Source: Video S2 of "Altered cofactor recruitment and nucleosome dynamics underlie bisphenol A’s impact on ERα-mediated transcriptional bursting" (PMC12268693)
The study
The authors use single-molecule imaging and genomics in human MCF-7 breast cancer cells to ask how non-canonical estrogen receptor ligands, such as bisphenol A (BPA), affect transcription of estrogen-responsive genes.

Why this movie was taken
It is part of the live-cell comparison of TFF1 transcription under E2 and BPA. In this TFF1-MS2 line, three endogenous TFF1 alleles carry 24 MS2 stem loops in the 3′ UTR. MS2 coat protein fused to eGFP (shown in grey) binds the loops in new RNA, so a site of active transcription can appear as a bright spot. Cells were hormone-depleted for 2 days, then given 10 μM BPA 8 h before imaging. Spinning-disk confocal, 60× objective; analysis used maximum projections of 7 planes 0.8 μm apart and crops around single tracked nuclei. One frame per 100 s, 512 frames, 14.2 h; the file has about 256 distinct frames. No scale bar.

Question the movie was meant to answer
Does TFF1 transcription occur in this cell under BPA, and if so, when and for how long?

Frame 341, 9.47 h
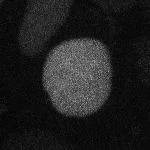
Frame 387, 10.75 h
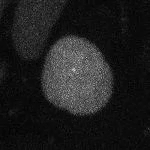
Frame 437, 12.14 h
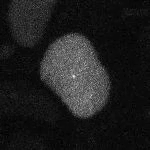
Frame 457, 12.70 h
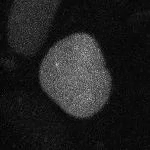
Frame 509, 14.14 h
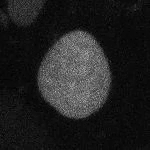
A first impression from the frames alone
All three TFF1 alleles enter an active episode together after hours of sparse firing. Seen: the edge allele fires strongly at about 10.2 h, the central one from 10.7 h and the upper one by 10.9 h. At 10.94 h three compact foci of similar brightness coexist, then switch off separately. Known: alleles often burst largely independently, with added cell-level (extrinsic) variation. Inference: a slow shared state (cell cycle, receptor, cofactor or kinase activity) opened all three promoters for 1-2 h, while each kept its own minute-scale timing. The pattern was picked after viewing one cell, so chance is not excluded.

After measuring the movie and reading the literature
Three copies of one gene fire together
In one bisphenol A-treated breast cancer cell, the three tagged copies of the estrogen-responsive gene TFF1 fired rarely for hours and then overlapped once for about ten minutes; counting bursts across this and one estradiol-treated cell shows no more overlap than chance, so a shared switch is not established.

TFF1 is an estrogen-responsive gene whose three tagged copies light up in this line when they make RNA. The first reader saw all three light up together near 11 h in a BPA-treated cell and proposed a shared cell state.

The event is real: one episode in one cell. After aligning the rotating nucleus, I traced each locus against control positions in the same nucleus. From about 4.8 to 10.2 h firing is rare. The edge copy fires at 10.2 h, stops, and returns at frame 389; the central copy starts at 385 and the upper one at 393. All three exceed the 99.9% control level in frames 393-399, then go off one after another. Focus, brightness and noise show no jump; frames are not repeated.

The shared cause is not established. The test it needs, allele pairs across many unselected cells with a vehicle control and a state reporter, cannot be run on two movies. The tests that can be run disagree. Counted as bursts, 12 of 36 in the BPA cell and 18 of 51 in the estradiol cell overlap another copy, which is what shifted traces give (P=0.40, 0.81), and a triple overlap appears by luck in 23% and 53% of shifted data. Counted as time, overlap is too long: 5 triple frames against 0.4, and 17 against 1.1 (jointly P=0.0002). One episode in each movie carries that result. In the BPA cell it would not stand out as the best of ten cells (P=0.07); the estradiol one would still stand out among thirty (P=0.01).

Jittering bursts by 15-30 minutes leaves the BPA overlap unsurprising, which fits a slow window but also fits chance clustering. Against a common window, the BPA central and edge copies correlate best 28 minutes apart.

Selection matters: Figure 1C shows these same cells at moments with three foci. The paper displays the event without testing coordination. Figure 2D has more multi-site cells than identical independent alleles would give, which stable differences between cells could explain. Figures 6, 7, S1 and S2 add no allele-timing test.

The nearest opened study, two GREB1 alleles in 45 MCF-7 cells, found correlated total output but uncorrelated moment-to-moment bursting. I could not open the 2019 TFF1-MS2 parent study.

Verdict: a clean event, most simply a coincidence in a display cell (about 55%), with a slow shared state still possible (about 40%). Cell cycle, receptor and cofactor are untested.

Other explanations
1. Slow nucleus-wide state that raises bursting at all three alleles for about 1-2 h (about 40%). For: duration-type measures in both cells (2 of 2): joint 22 triple frames, P=0.0002; onsets at frames 385, 389, 393 (BPA) and 489, 490, 493 (E2); BPA overlap survives ±15-30 min jitter (P=0.36, 0.18) and not ±120 min (P=0.03); BPA 2-h scan P=0.007. Against: burst counts at chance; E2 2-h scan only P=0.04 by shifting and 0.11 by burst shuffling; BPA central-edge correlation peaks at a 28-min lag, not zero; without the last episode E2 has raw r=0.10 (P=0.018) but 30-min smoothed r=-0.21 (P=0.89); the late E2 episode is cut off by the movie end.

2. Focus or detection improvement (about 3%). Against: no jump in sharpness, noise or brightness; foci switch off one by one; in E2 one locus stays at z 10-11 at frames 504-505 while two vanish.

3. Stable responsive and unresponsive cells: likely true as well, explains multi-site cells in smFISH but not clustering in time.

4. Allele misassignment: possible for early dim foci (for example frames 19-23); does not affect frames 393-399.

5. Replication or pre-mitotic state: nuclear area and brightness change in both cells, no marker, untested.

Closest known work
Nearest opened: PMC5825209 (Fritzsch et al. 2018). Same: MCF-7, estrogen-responsive gene (GREB1), two tagged alleles live in one nucleus, shared trans-acting cell state. Differs: in 45 cells moment-to-moment bursting was uncorrelated (PCC 0.01) while total output correlated (0.54), a stable factor. What would be left as new: a time-varying shared input within hours at TFF1, for which there are 2 selected cells and mixed tests.

PMC12268693 (source, opened): shows the three foci, no test.

PMC13174303 (same group's protocol, opened by keyword): uses distances between multiple active alleles for tracking; no coordination analysis in the passages read.

PMC10847334 (opened by keyword): allele coordination from scRNA-seq varies by gene and tracks allelic accessibility; snapshots, mouse cells.

PMC12458927 (opened by keyword): TFF1-high and TFF1-low populations; no allele timing in the passages read.

PMC12000877 (abstract only): cell-cycle dependence of burst parameters.

Rodriguez et al. 2019, the parent TFF1-MS2 study, was not found in the searches; whether it reports allele correlation is unchecked.

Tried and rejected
Duplicate frames: rejected. Focus, bleaching or noise change: rejected. Foci from noise: rejected by control positions. Synchrony through the whole BPA movie: rejected. More overlapping bursts than chance: rejected in both cells. Minute-scale locking in the BPA cell: not supported; in E2 suggestive (±15 min P=0.08, ±30 min P=0.02). Self-clustering of each locus as sole cause: under random burst placement only the central BPA locus is marginal (P=0.046). S1/S2 mix-up: excluded, nuclei match the labelled rows of Fig. 1C.

